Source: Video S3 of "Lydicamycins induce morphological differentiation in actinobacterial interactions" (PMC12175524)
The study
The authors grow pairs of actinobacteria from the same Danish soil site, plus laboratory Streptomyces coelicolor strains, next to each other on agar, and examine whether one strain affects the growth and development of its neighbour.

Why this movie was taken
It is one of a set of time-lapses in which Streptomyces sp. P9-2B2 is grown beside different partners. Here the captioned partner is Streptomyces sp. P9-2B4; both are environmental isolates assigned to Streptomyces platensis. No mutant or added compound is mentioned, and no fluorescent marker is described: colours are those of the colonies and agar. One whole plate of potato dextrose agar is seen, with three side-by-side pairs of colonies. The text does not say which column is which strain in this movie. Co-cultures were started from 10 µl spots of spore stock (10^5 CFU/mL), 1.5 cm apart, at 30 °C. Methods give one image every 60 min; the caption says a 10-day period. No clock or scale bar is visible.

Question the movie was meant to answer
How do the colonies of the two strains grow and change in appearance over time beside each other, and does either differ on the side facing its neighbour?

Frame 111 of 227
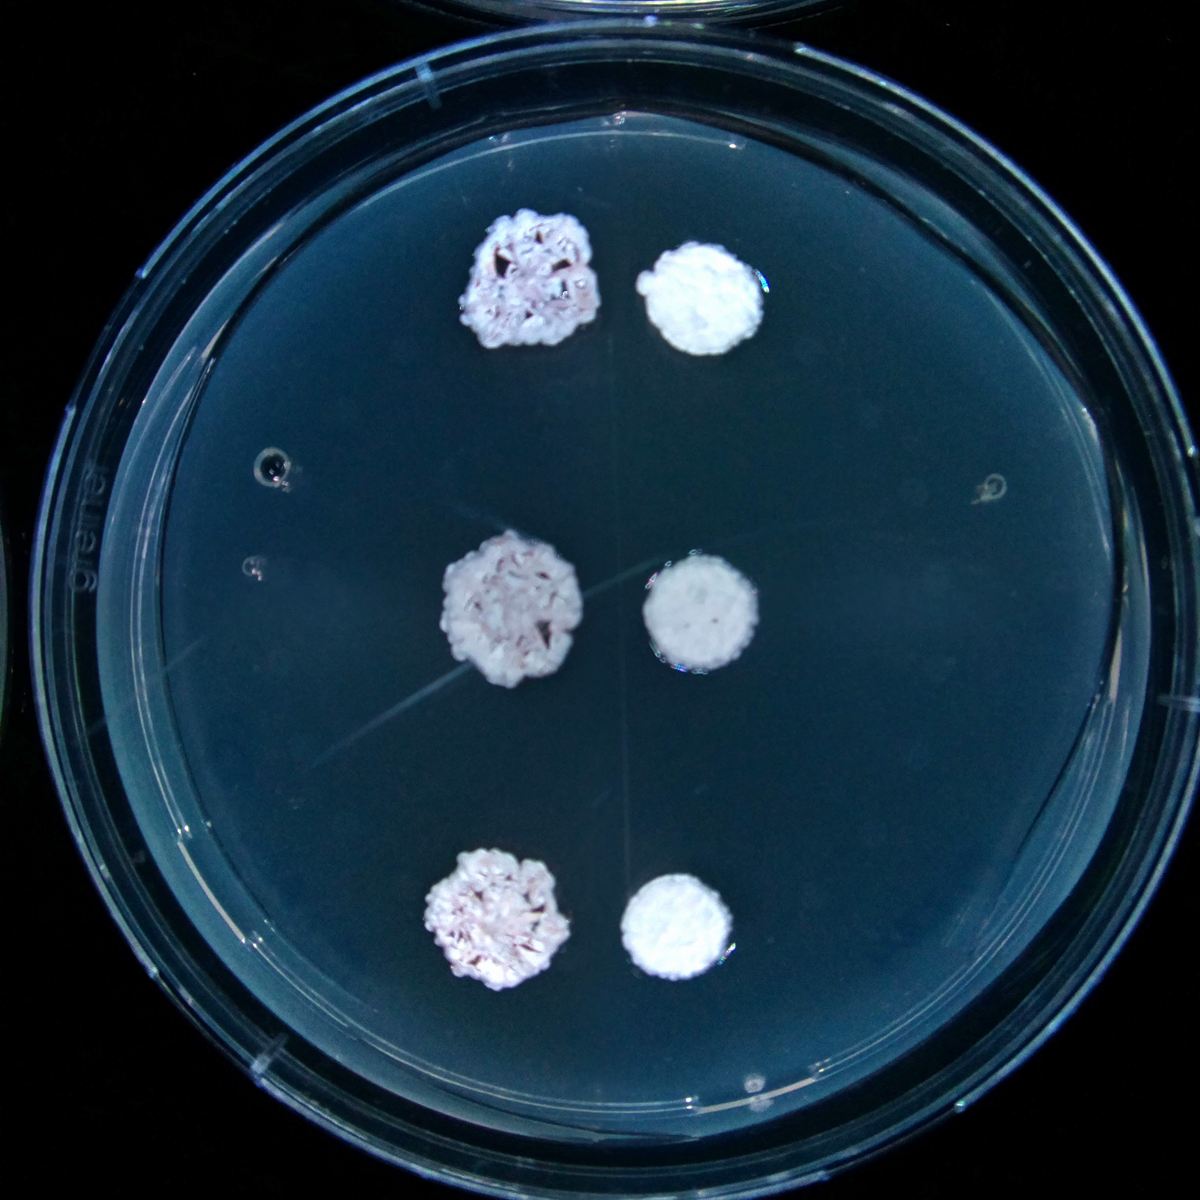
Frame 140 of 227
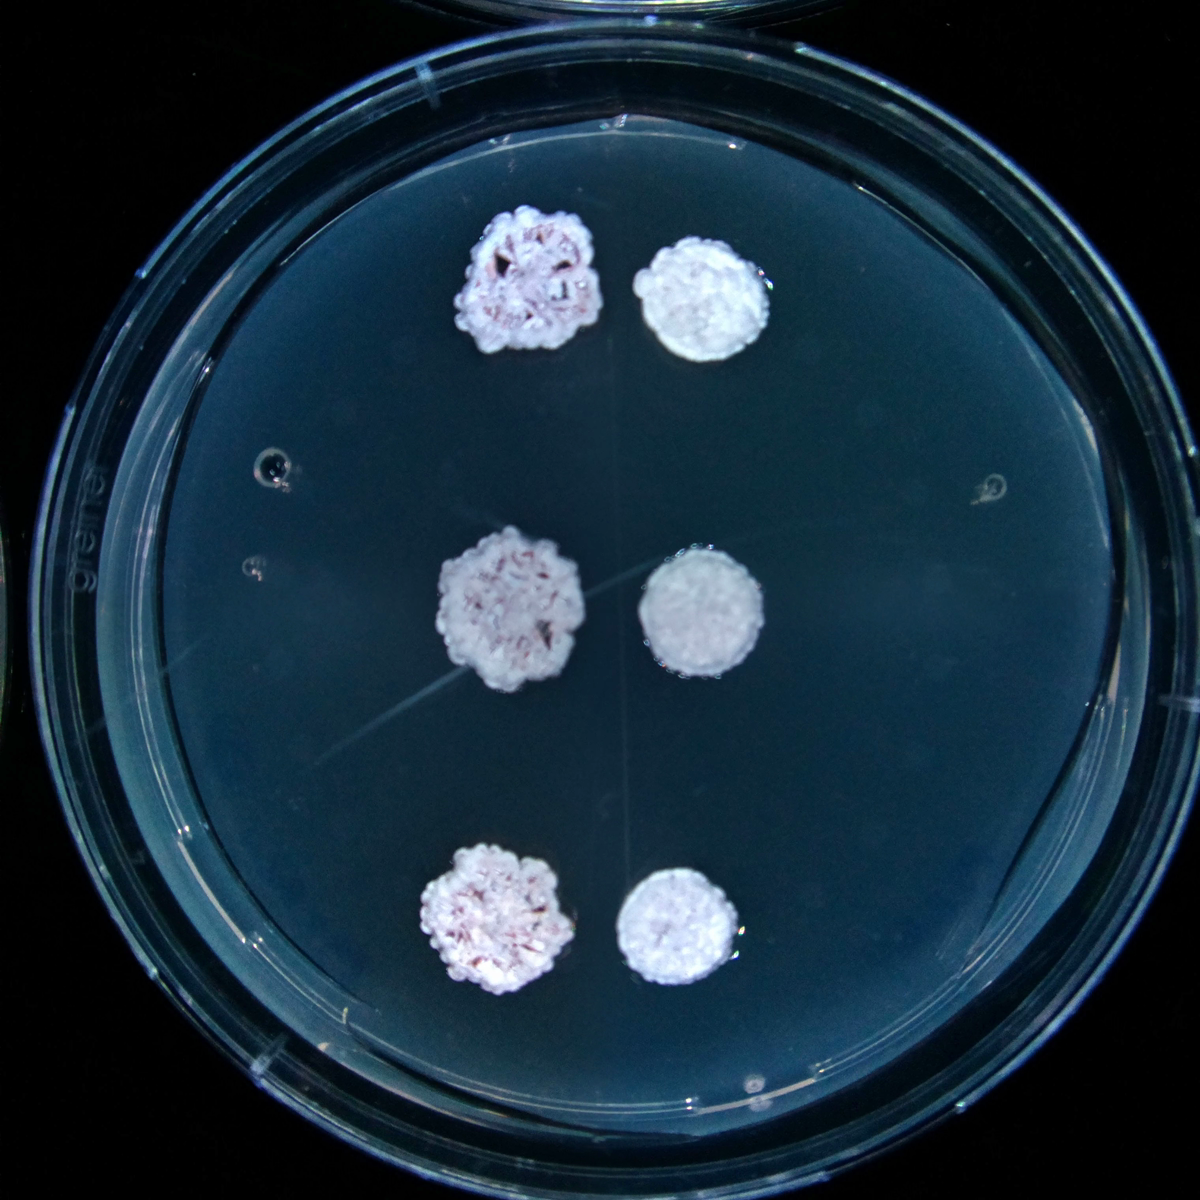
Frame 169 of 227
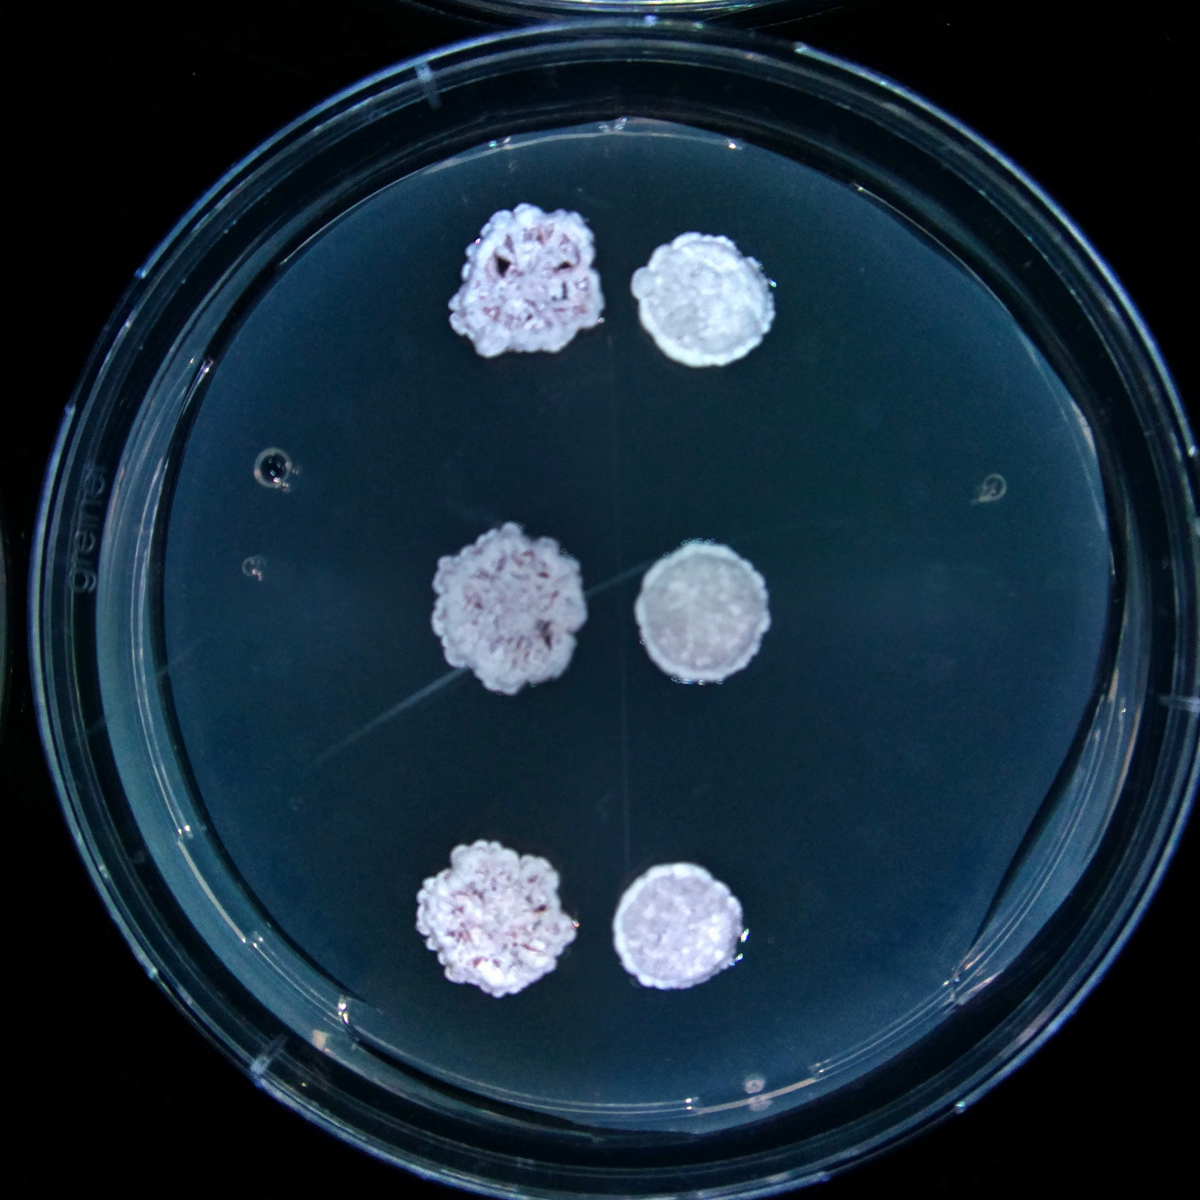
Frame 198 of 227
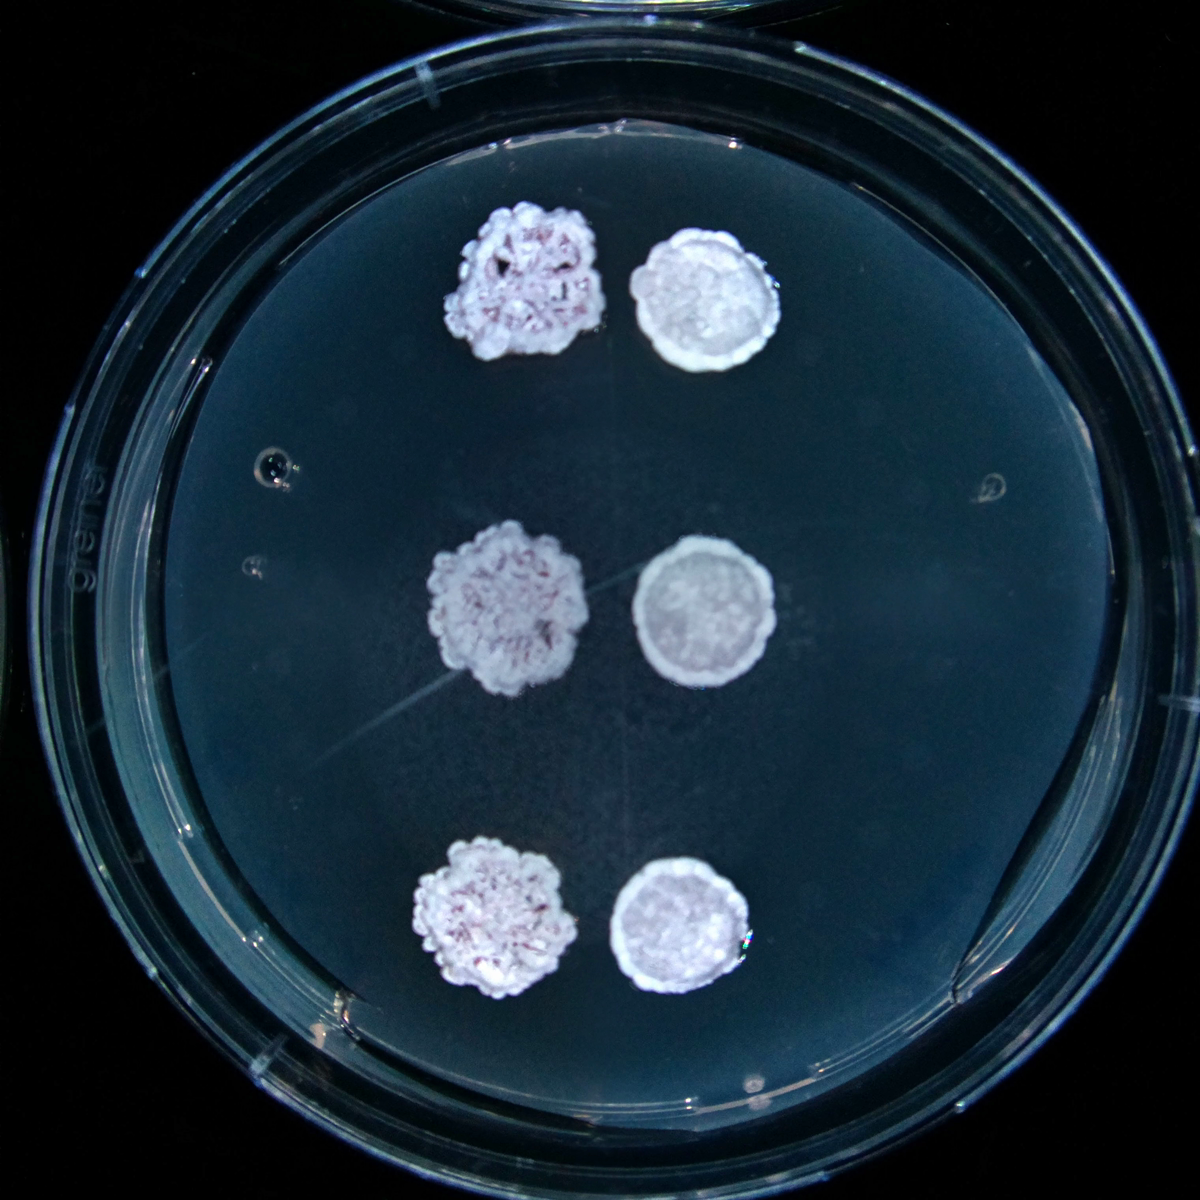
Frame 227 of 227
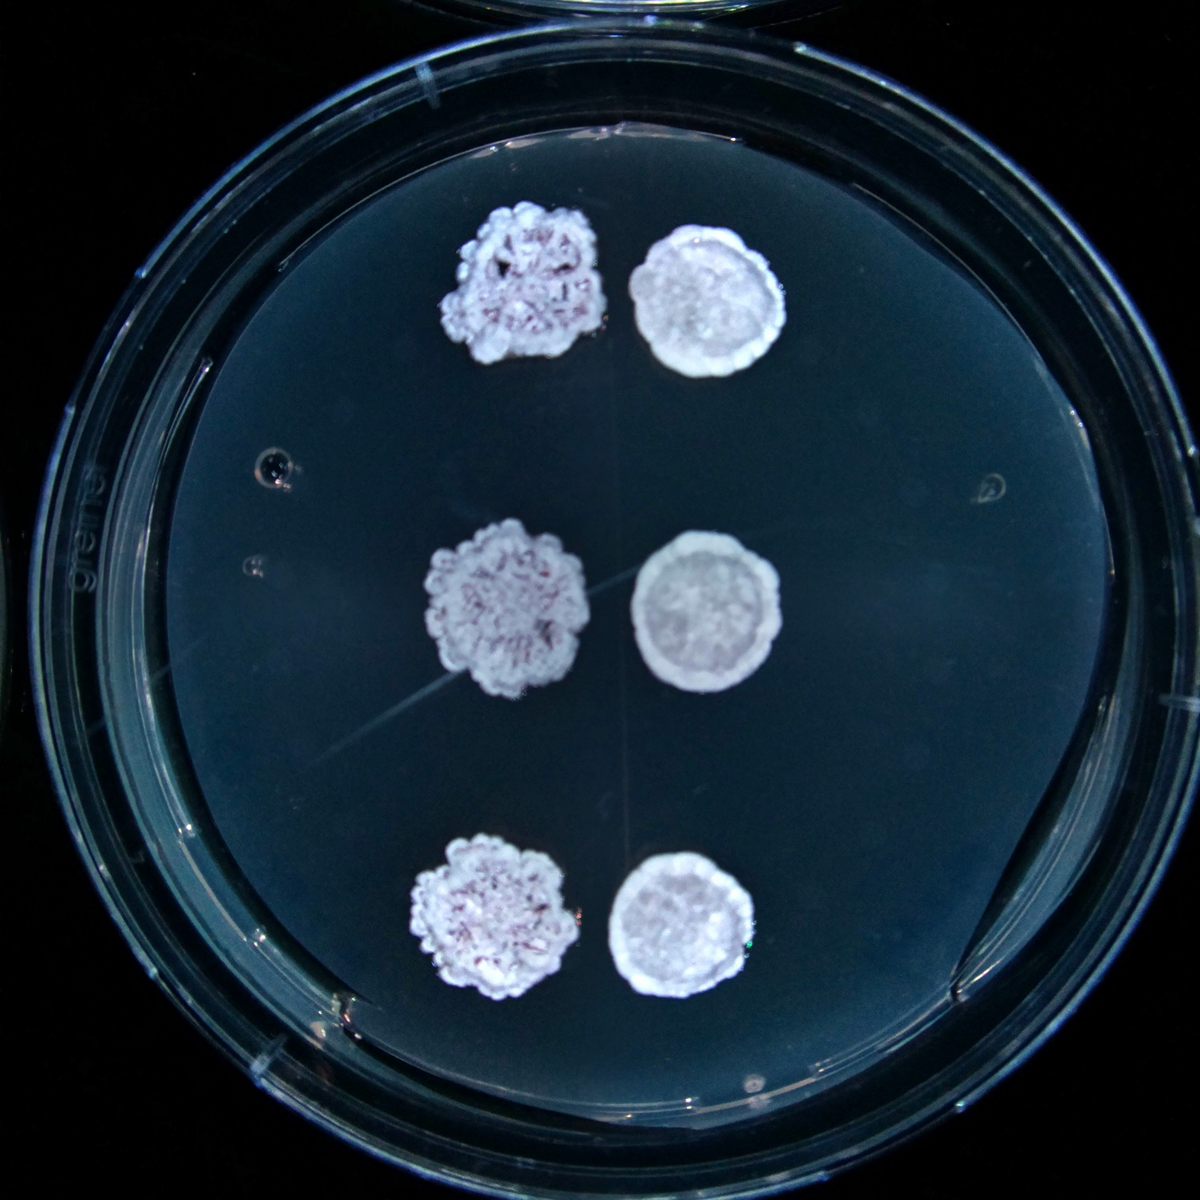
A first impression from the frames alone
Grey zone forms across the whole disc at once, then stops at a nearly fixed boundary while the white rim keeps widening. Seen: the white discs dull from about 117 h in all three colonies together. A paler rim separates out and broadens to the end, while the grey zone hardly expands. Established: in many streptomycetes maturing spore chains turn grey, so a purely age-driven front should follow the margin outward. Inference: mycelium laid down after a certain time seems to follow a different course, for example because later nutrient, water or signalling conditions no longer support maturation. Alternatively, the interior was changed by a single colony-wide event such as aerial collapse or lysis. The boundary may record the colony's size at that event.

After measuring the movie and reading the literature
Dulled colony centre slows while white rim widens
On one plate, three of three white bacterial colonies turned duller across most of the disc within about a day, and the edge of the dull zone then moved far more slowly than the colony edge, leaving a widening white rim whose cause is untested.

The right-hand colonies are taken to be Streptomyces P9-2B4, since the folded left-hand ones look like P9-2B2 in its other movies. Everything here rests on three colonies on one plate. There is no P9-2B4 monoculture and no microscopy, so neither cause nor mechanism is tested.

In 3 of 3 colonies the white disc loses brightness after about frame 105-115. Between r = 20 and 47 px the drop comes within 12-18 h, slightly later outward. A pale rim then spreads. From frame 165 to 225 its inner boundary moves at 0.037-0.045 px/h in the three colonies, while the margin moves at 0.149-0.161 px/h. All three boundary slopes exceed zero, so it creeps and is not fixed. An earlier, rougher detector agrees for the middle and bottom colonies but has the top boundary moving from 53 to 60 px. Late in the movie the rim brightens while the core fades, and it is a broad plateau, which argues against lighting or slope.

The first reader's interpretation is only partly supported. Disc-wide simultaneity is expected if mycelium from the inoculated spot, out to about 38 px, shares one age. The core dulled about 85-100 h after whitening. With that lag an age-driven front would end near the observed boundary, and most of the rim is too young to test when the movie stops. In the top colony, mycelium at 53-59 px dulled at ages 91-97 h, as a clock predicts. Only one sampled radius in one colony was undulled past 100 h (59 px, middle, 103 h), and that ring was never very bright. Permanent arrest of the rim is therefore shown in 0 of 3.

Against a strict clock, an 85 h lag predicts about five times the boundary speed measured in 3 of 3, and mycelium at 44-50 px dulled early, at 60-82 h, in 3 of 3. The boundary lies where the margin was at 120-135 h, close to the core's drop. That fits a boundary set by colony size at an event, but does not prove it.

The rim is narrower and the margin shorter on the side facing P9-2B2 in 3 of 3 (few away angles in two), so the neighbour may affect its width. The rim is not confined to one side.

The paper text read does not describe this. Figs 1 and 4 show other strains; Fig. S10, which should show this plate, could not be opened. The nearest paper opened is PMC1249576, where an early circle's border persists through sporulation. What is left is a time course for a new strain. Three to four more days of filming would settle the age clock.

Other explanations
1. Ordinary age-driven maturation with a noisy lag of about 90 h; synchrony comes simply from the inoculated spot (about 35%). For: core lag 85-100 h; top colony ages 91-97 h at the boundary; final boundary near the place a clock predicts at frame 227; a check slope in the top colony. Against: a check slopes in 3 of 3; early dulling at r = 44-50 px in 3 of 3. Needs a longer movie.
2. Surface change (collapse, wetting, lysis, guttation) without sporulation: not separable from the best explanation here. For: droplets fade as the rim spreads in the middle colony; rim thin or absent where droplets persist in the other two.
3. Lighting, slope or exposure (under 5%). Against: late in the movie the rim brightens while the core falls; the rim is a broad plateau; found at 120 of 120 angles in the middle colony from frame 190, 107 and 94 at frame 227 in top and bottom.
4. Effect of the P9-2B2 neighbour (about 10% as cause of the rim). For: facing the partner the rim is narrower in 3 of 3 (13.0 v 16.0, 12.2 v 16.2, 15.2 v 16.4 px; only 3 and 8 usable away angles in top and bottom) and the margin shorter (71.5 v 80.0, 71.0 v 77.5, 69.5 v 75.5 px). Against: the rim is not confined to one side. A plate-wide effect is not excluded without a monoculture.
5. Plate-wide event near 110 h. Against: left colonies show no matching step, though sampled only every 15 frames.

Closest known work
Nearest: PMC1249576 (passages opened), Streptomyces antibioticus surface cultures: circles set by the inoculum persist, and a colour change marks the original circle's border at 80 h, during sporulation. Same: a lasting boundary recording an early growth phase. Differs: confluent plates with staining; border set by early germination. Left as new: a time course for P9-2B4 in which the boundary lies near the colony's edge at about 5 days and then creeps at about a quarter of margin speed.
PMC12919038 (passages opened): Bacillus subtilis; sporulation wave from within with a narrow growing front. Differs: that wave follows the leading edge and the front narrows; here the rim widens.
PMC8262882 (passages opened): S. coelicolor; bldN expression radiates from the centre. Differs: moving waves.
PMC11005364 (passages opened): S. venezuelae exploration alongside sporulation; here spread is slow.
PMC7760128 (passages opened): sporulation timing in S. coelicolor; no such boundary in passages read.

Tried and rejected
Exposure drift: rejected because rim and core diverge late in the movie. Plate movement: a jump of about 8 px at frames 67-68 and slow drift up to 1.9 px, registered. Frame 110 is corrupt and excluded. First boundary detector picked interior texture in early frames and used changing angles; replaced by a fixed-angle half-height detector that searches only outside about 45 px and could miss a boundary further in. The two disagree in the top colony, and both results are given. P9-2B2 brightness as a control: earlier, patchy, affected by folds, so weak.

